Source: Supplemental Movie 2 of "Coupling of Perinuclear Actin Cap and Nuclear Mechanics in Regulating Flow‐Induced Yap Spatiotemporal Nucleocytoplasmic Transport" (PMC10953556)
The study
The authors grow primary human umbilical vein endothelial cells (HUVECs) on a fibronectin-coated membrane in a microfluidic channel, expose them to unidirectional or oscillatory flow, and study the actin over the nucleus, nuclear stiffness and the location of the protein YAP, by experiment and computer model.

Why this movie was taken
It is part of the basic check of the flow system. One panel shows a HUVEC layer from above under oscillatory flow, in greyscale transmitted light that looks like phase contrast (the method is not stated); no fluorescent marker is visible. The paper's oscillatory condition is 1 Hz, 0 ± 12 dyne per square cm; that this movie used it is likely but not stated. Cells were seeded at about 500 per square mm. The vertical white arrow is labelled 'Oscillatory flow' and marks the flow axis. The printed clock runs from 0 to 1160 min; many frames are repeats, with about 31 distinct images. Scale bar 100 µm.

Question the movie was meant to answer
What happens to the number of cells and the contacts between them during oscillatory flow?

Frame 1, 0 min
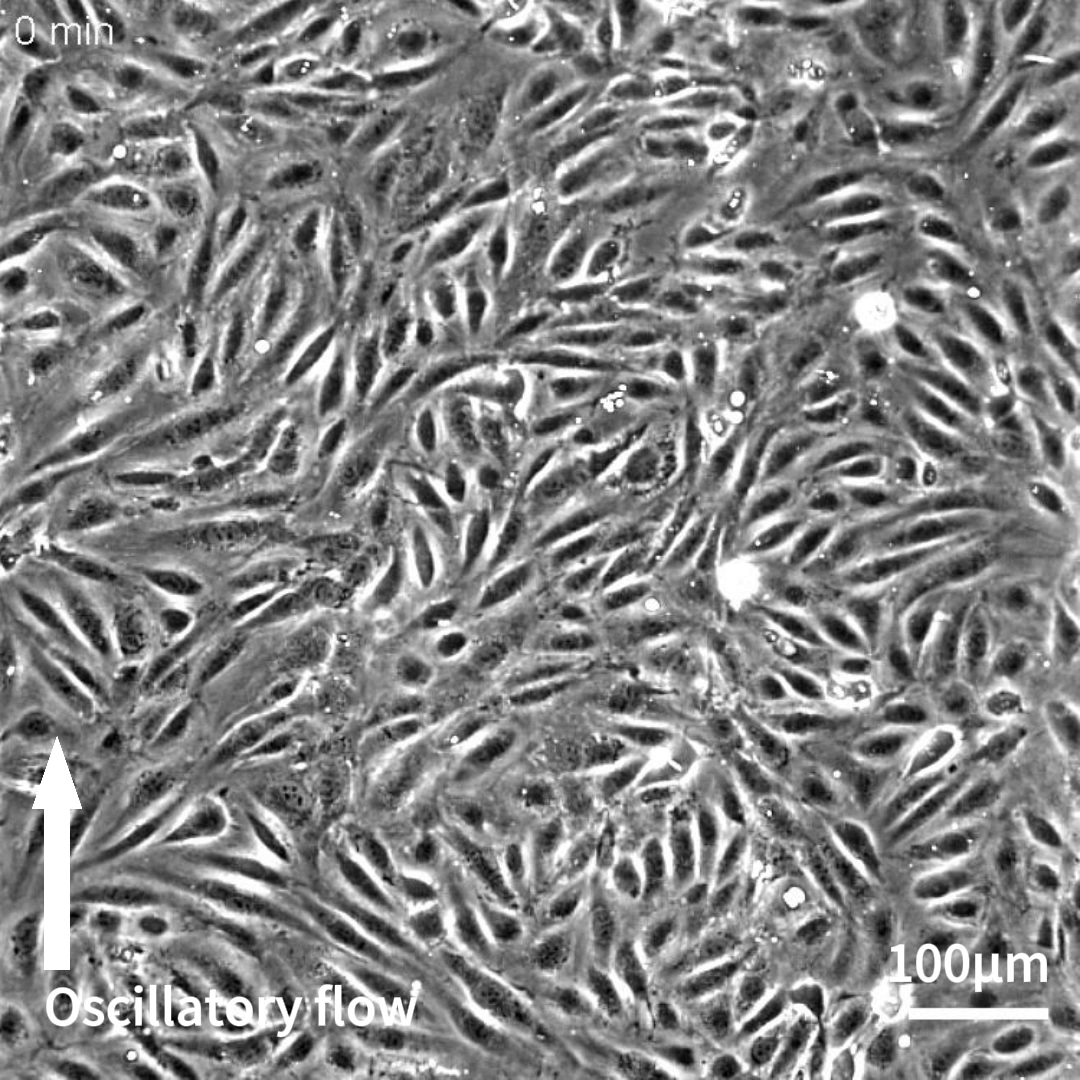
The endothelial cells form a closed, crowded sheet, the in vitro version of a vessel's inner lining. In such layers VE-cadherin junctions couple neighbours and their actin, while integrins grip the fibronectin below. Junctional complexes, integrins and other sensors at the surface turn shear stress into changes in actin, adhesion and gene expression. Steady one-way flow usually makes endothelial cells elongate and align; flow that reverses, probably each second here, gives little net direction, and elsewhere it is linked to poor alignment, more turnover and inflammatory signalling. The experiment asks whether the sheet keeps its cells and their contacts under that load.

At time zero the layer is essentially confluent: cell bodies abut or are joined by thin, spread lamellae, with no obvious large bare gaps. Many cells are already spindle-shaped, but they lie in small parallel patches that point different ways, many across the flow axis. This local order probably comes from crowding and contact between neighbours rather than from flow. The few very bright, rounded bodies could be dividing, dying or loosely attached cells; one frame cannot separate these. Transmitted light shows that cells touch, but not whether their junctions are mature or tight.

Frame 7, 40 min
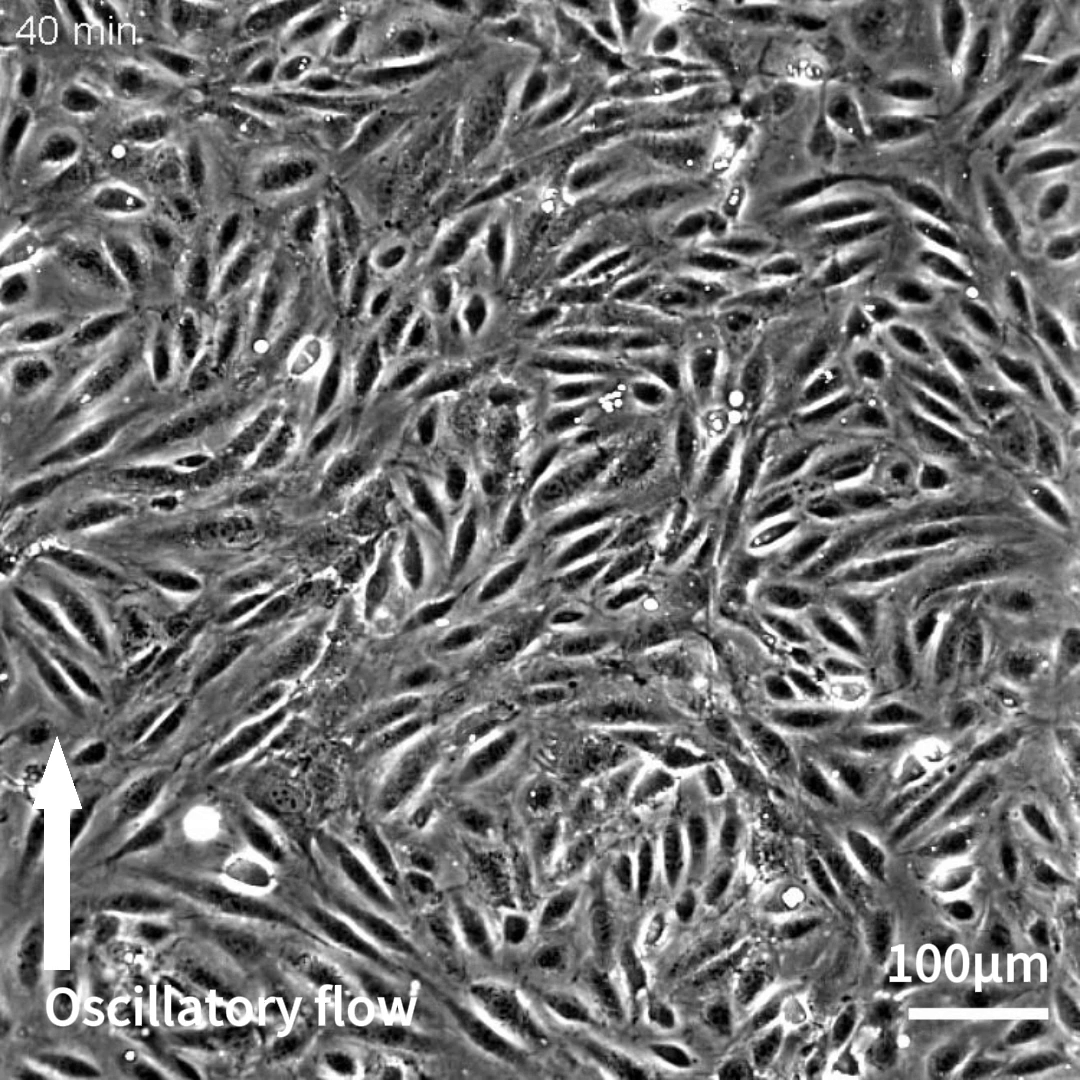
The sheet holds its contacts through the first 40 minutes while individual cells change place and shape within it. The two brightest round bodies in the right half are gone, and neither leaves an obvious bare patch: spread cytoplasm and neighbouring cells occupy both sites. They may have been loose cells carried off by the flow, or rounded cells that divided and flattened again; this interval is too long to tell.

Other cells have newly rounded up. One in the left half, among spindle-shaped neighbours, is now a bright-edged oval with a bar across it, which probably marks mitosis, with either aligned chromosomes or a new division plane. So some turnover seems to be under way, with no clear change in cell number.

The parallel patches mostly keep their members and directions, such as the fan of cells below the centre, and show no shared turn along the flow axis. Actin remodelling for alignment usually takes hours, so this is too early to credit the reversing flow.

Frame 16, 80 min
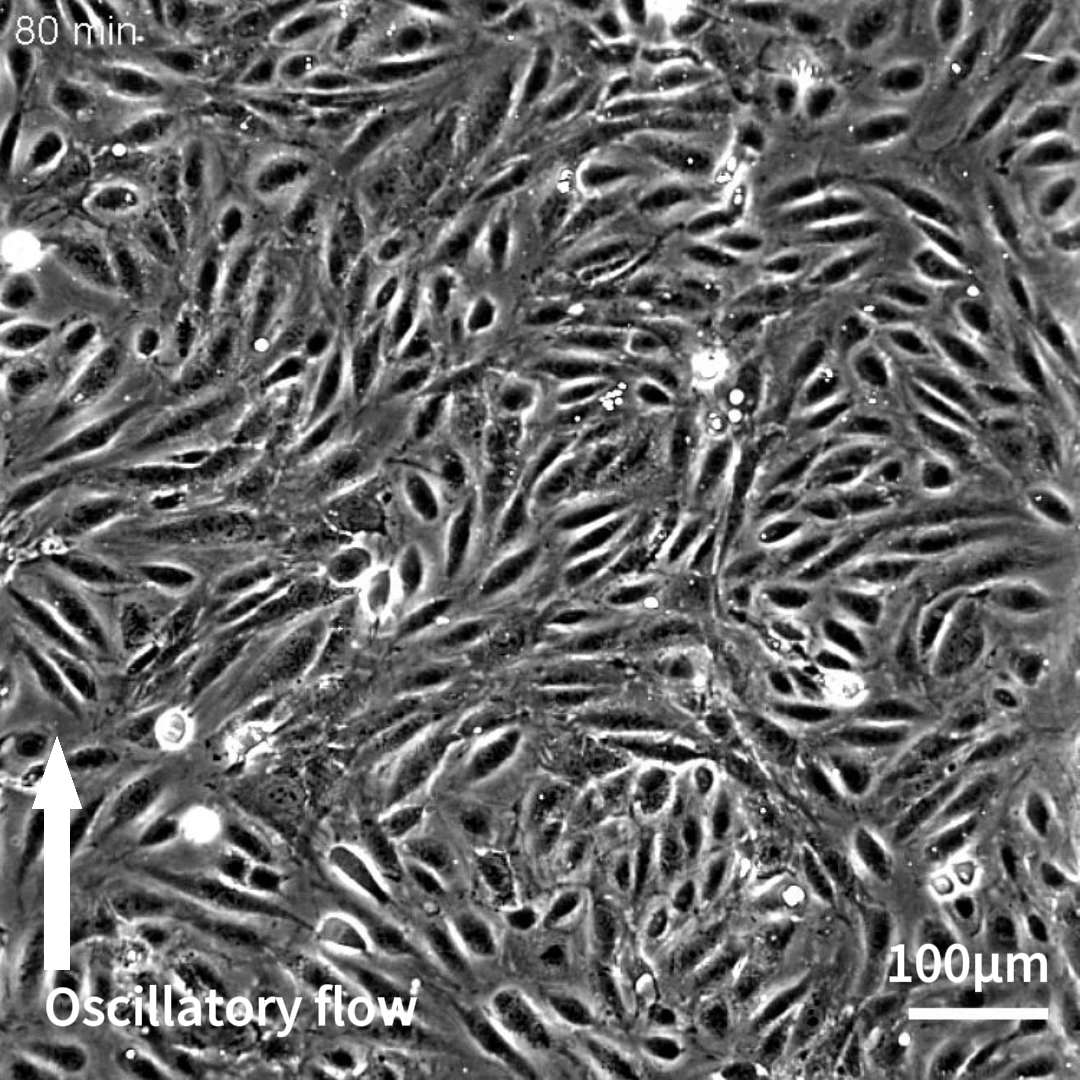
The endothelial cells are dividing within the sheet while it stays closed. In the lower left, the bright-edged rounded cell of 40 min has been replaced by two small, dark cells side by side, as expected of daughters just after cytokinesis. The barred oval noted earlier has also gone, and two compact cells now lie close to its site, which supports the mitosis reading. Other cells have newly rounded or retracted, including one with a bar across it, so more divisions are probably under way.

Rounding means a cell loosens its grip on fibronectin, yet neighbours still fill the space around these cells and no lasting gap opens. Divisions should add cells, but any net gain is uncertain: an irregular bright clump near the daughters could be a dying cell or debris. The very bright ball below it has not changed, which fits a loose or dead cell better than mitosis.

The patches still show no common turn toward the flow axis.

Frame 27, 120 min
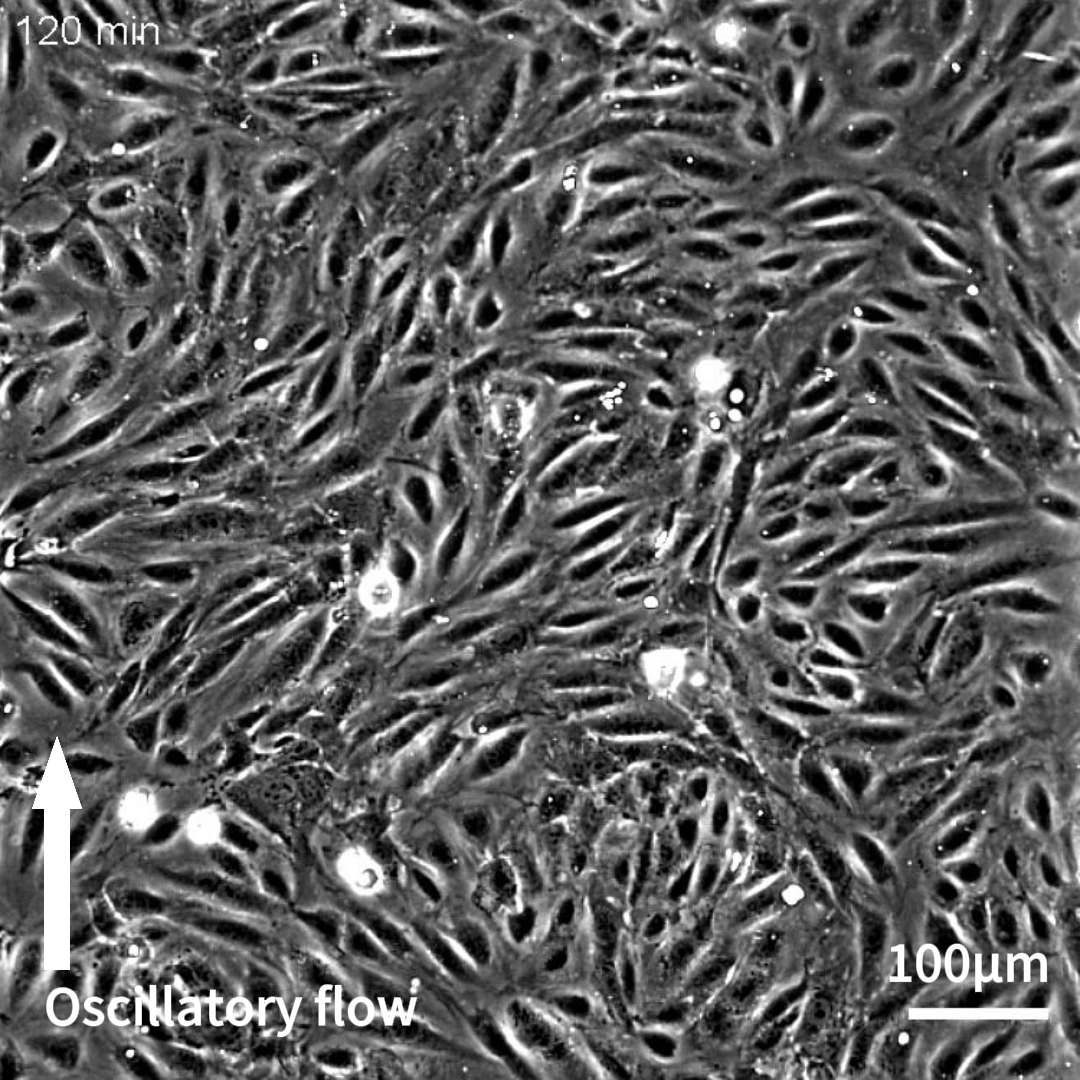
Division and re-spreading continue, and the sheet closes over each site. In the lower left, two compact dark cells have replaced the barred round cell of 80 min, so that bar was probably a mitotic figure. The earlier daughter pair beside it has moved slightly apart and elongated, as expected when new cells rebuild adhesions to fibronectin and junctions with neighbours. Further up, the retracting cell has become a bright sphere with internal structure, probably entering mitosis: actomyosin tension rounds the cell as its focal adhesions disassemble.

Not every rounding need be division. A cell near the centre has turned bright, rough and granular, which could be blebbing and death. The irregular clump near the daughters has gone, leaving ruffled cell edges but no lasting bare patch. The unchanged bright ball now has a similar neighbour, whose origin is unclear.

Divisions add cells locally, but net gain remains unproven. The parallel patches still keep their own directions.

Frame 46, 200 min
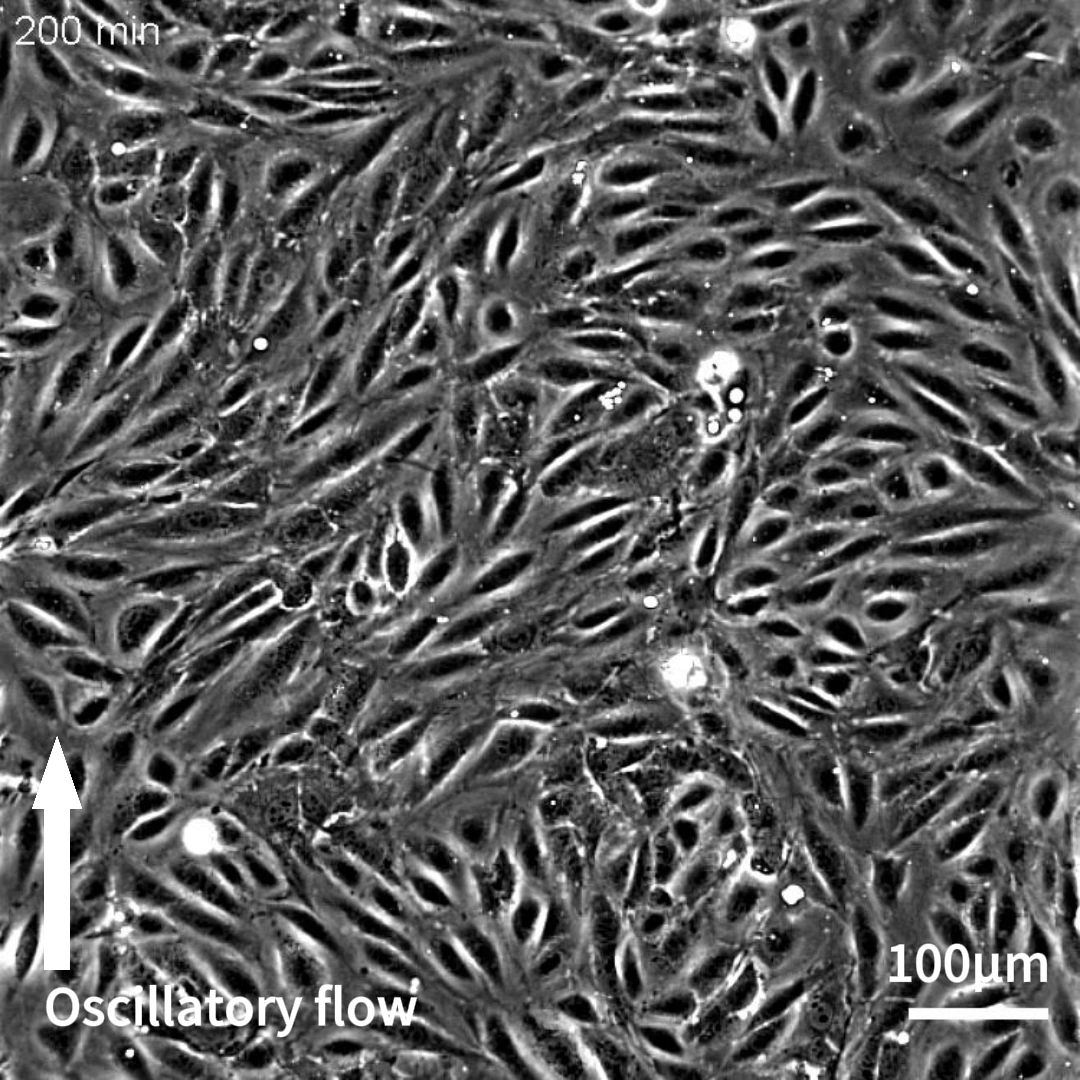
The sheet is still turning cells over without losing its contacts. The structured bright sphere among the spindle cells left of centre was gone by 160 min, and by 200 min compact, bright-edged cells lie at its site. This fits division and re-spreading, although detachment that exposed cells beneath is not excluded.

In the lower left, one of the two bright balls has disappeared, and two dark, spindle-shaped cells occupy that area. One probably lay beside the ball already, so this could be a division or a loose cell carried away; the other ball persists.

The rough, granular cell near the centre has given way to flat, textured cells, so my suggestion that it was dying is weaker: retraction and re-spreading would also explain it. Two brighter, irregular bodies right of centre persist, the upper since 80 min and the lower since 120 min. That is longer than the roughly 40 min the clearer divisions have taken, so slow mitosis, loose attachment and death are all possible. The small round particles beside each were already there at 0 or 40 min and have not moved, so they are not fragments of these cells.

Neighbours or daughters cover the vacated sites, probably by extending lamellae and rebuilding adhesions. Net cell gain remains uncertain, and the patches still lack a common alignment with flow.

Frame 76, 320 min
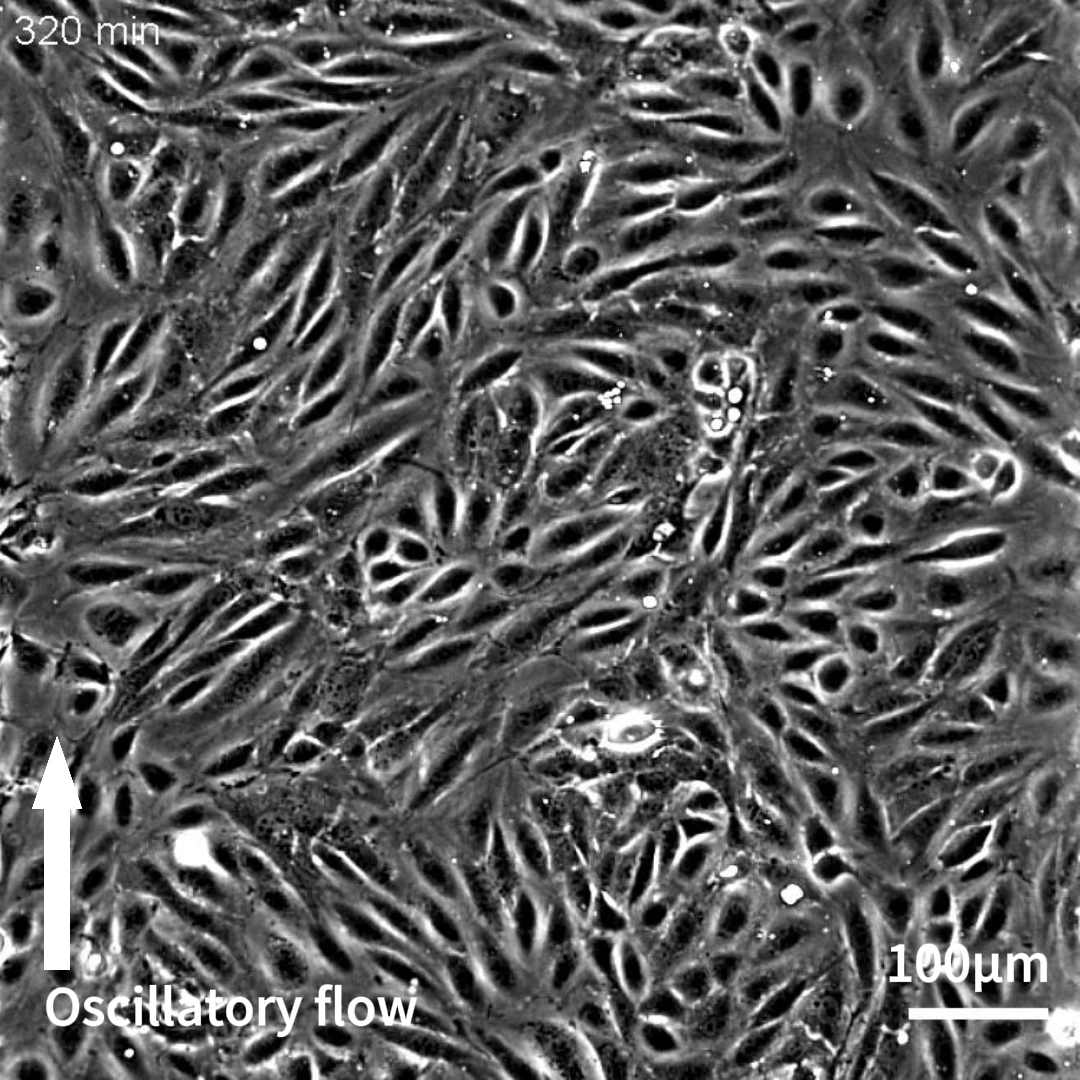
Cells divide in several parts of the sheet and the daughters stay within it, yet the sheet as a whole has not become denser. Left of centre, the bright-edged oval of 200 min rounded up by 240 min and gave compact cells by 280 min, which now form a tight cluster with their neighbours. Right of centre, another cell went from rough and rounded to a close pair and then spread, all within 80 min, a pace that fits mitosis followed by rebuilding of fibronectin adhesions. A newly bright oval trailing fine spikes below the centre is probably entering mitosis, its spikes being retraction fibres.

Of the two irregular bodies right of centre, the upper has been replaced by a group of compact cells, which favours division or re-spreading over death. The lower faded between 240 and 280 min without a clear daughter pair, leaving flat cells and the fixed particle that had lain beside it, so flattening or loss are both possible.

No lasting gap marks these sites. The number of cell bodies is about the same as at the start, roughly 800 per square mm, so births are too few to show or are matched by cells that leave. The patches still do not align with flow.

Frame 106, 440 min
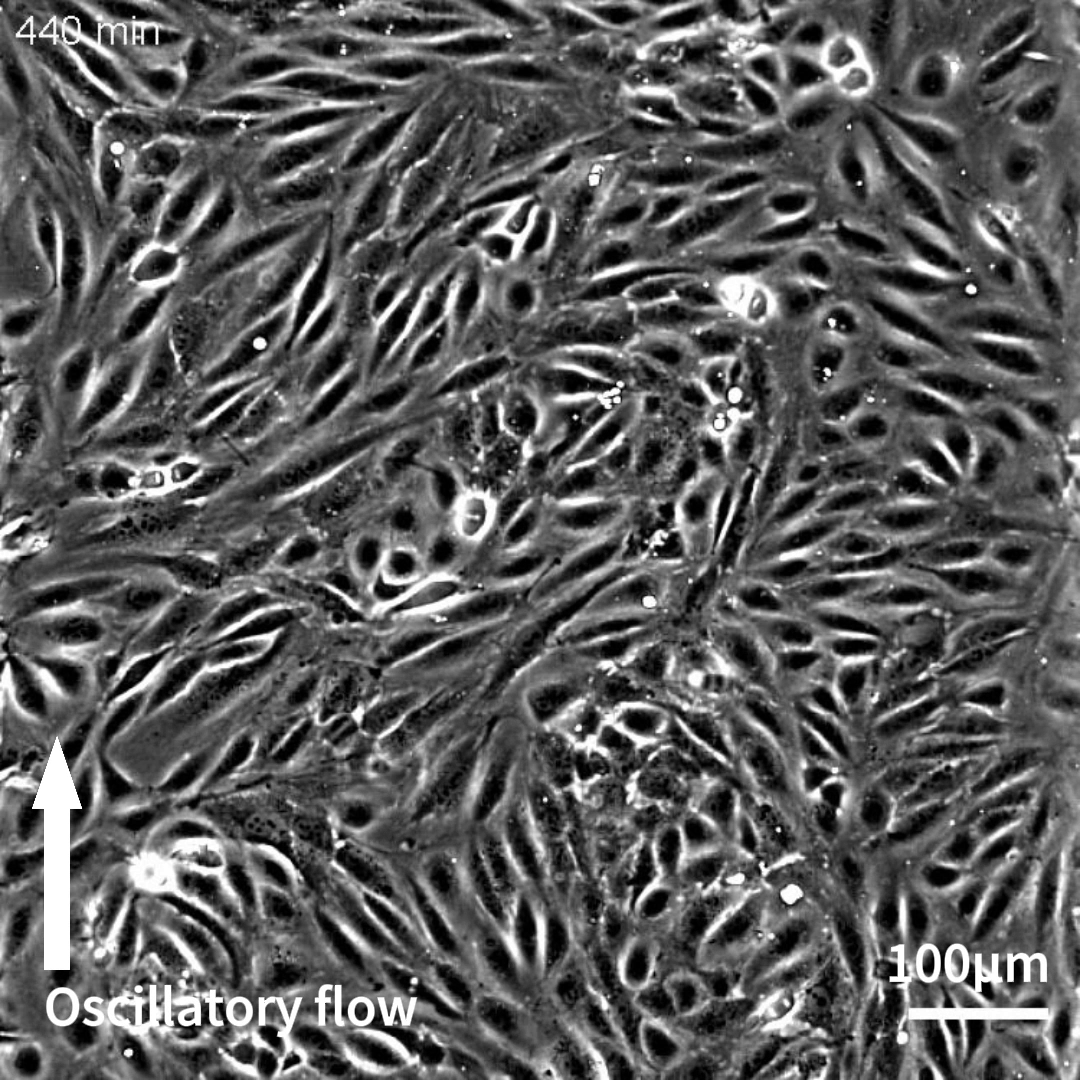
Mitosis continues inside the closed sheet. The spiked oval below the centre became a bright sphere by 360 min and gave compact, bright-edged cells by 400 min, which are now flattening among their neighbours. That supports the mitosis reading. At the right, a bright-edged spindle cell gave a round pair within 40 min that then spread. New round pairs near the top right and right of centre, and a barred oval beside the tight cluster, suggest further divisions.

The lower-left ball, which I took for a loose or dead cell, has changed shape and now lies beside a bright-edged elongated body; re-spreading, division and displaced debris all remain possible. Right of centre, a dark granular clump with a bright core has stayed in place since about 240 to 280 min while neighbours moved around it, so it is probably the remains of a cell or debris held on the layer.

At the left, a broad, smooth area with a sharp rounded edge is probably one cell's thin lamella, although bare membrane cannot be excluded there. Elsewhere contacts look continuous, and the patches still do not align with flow.

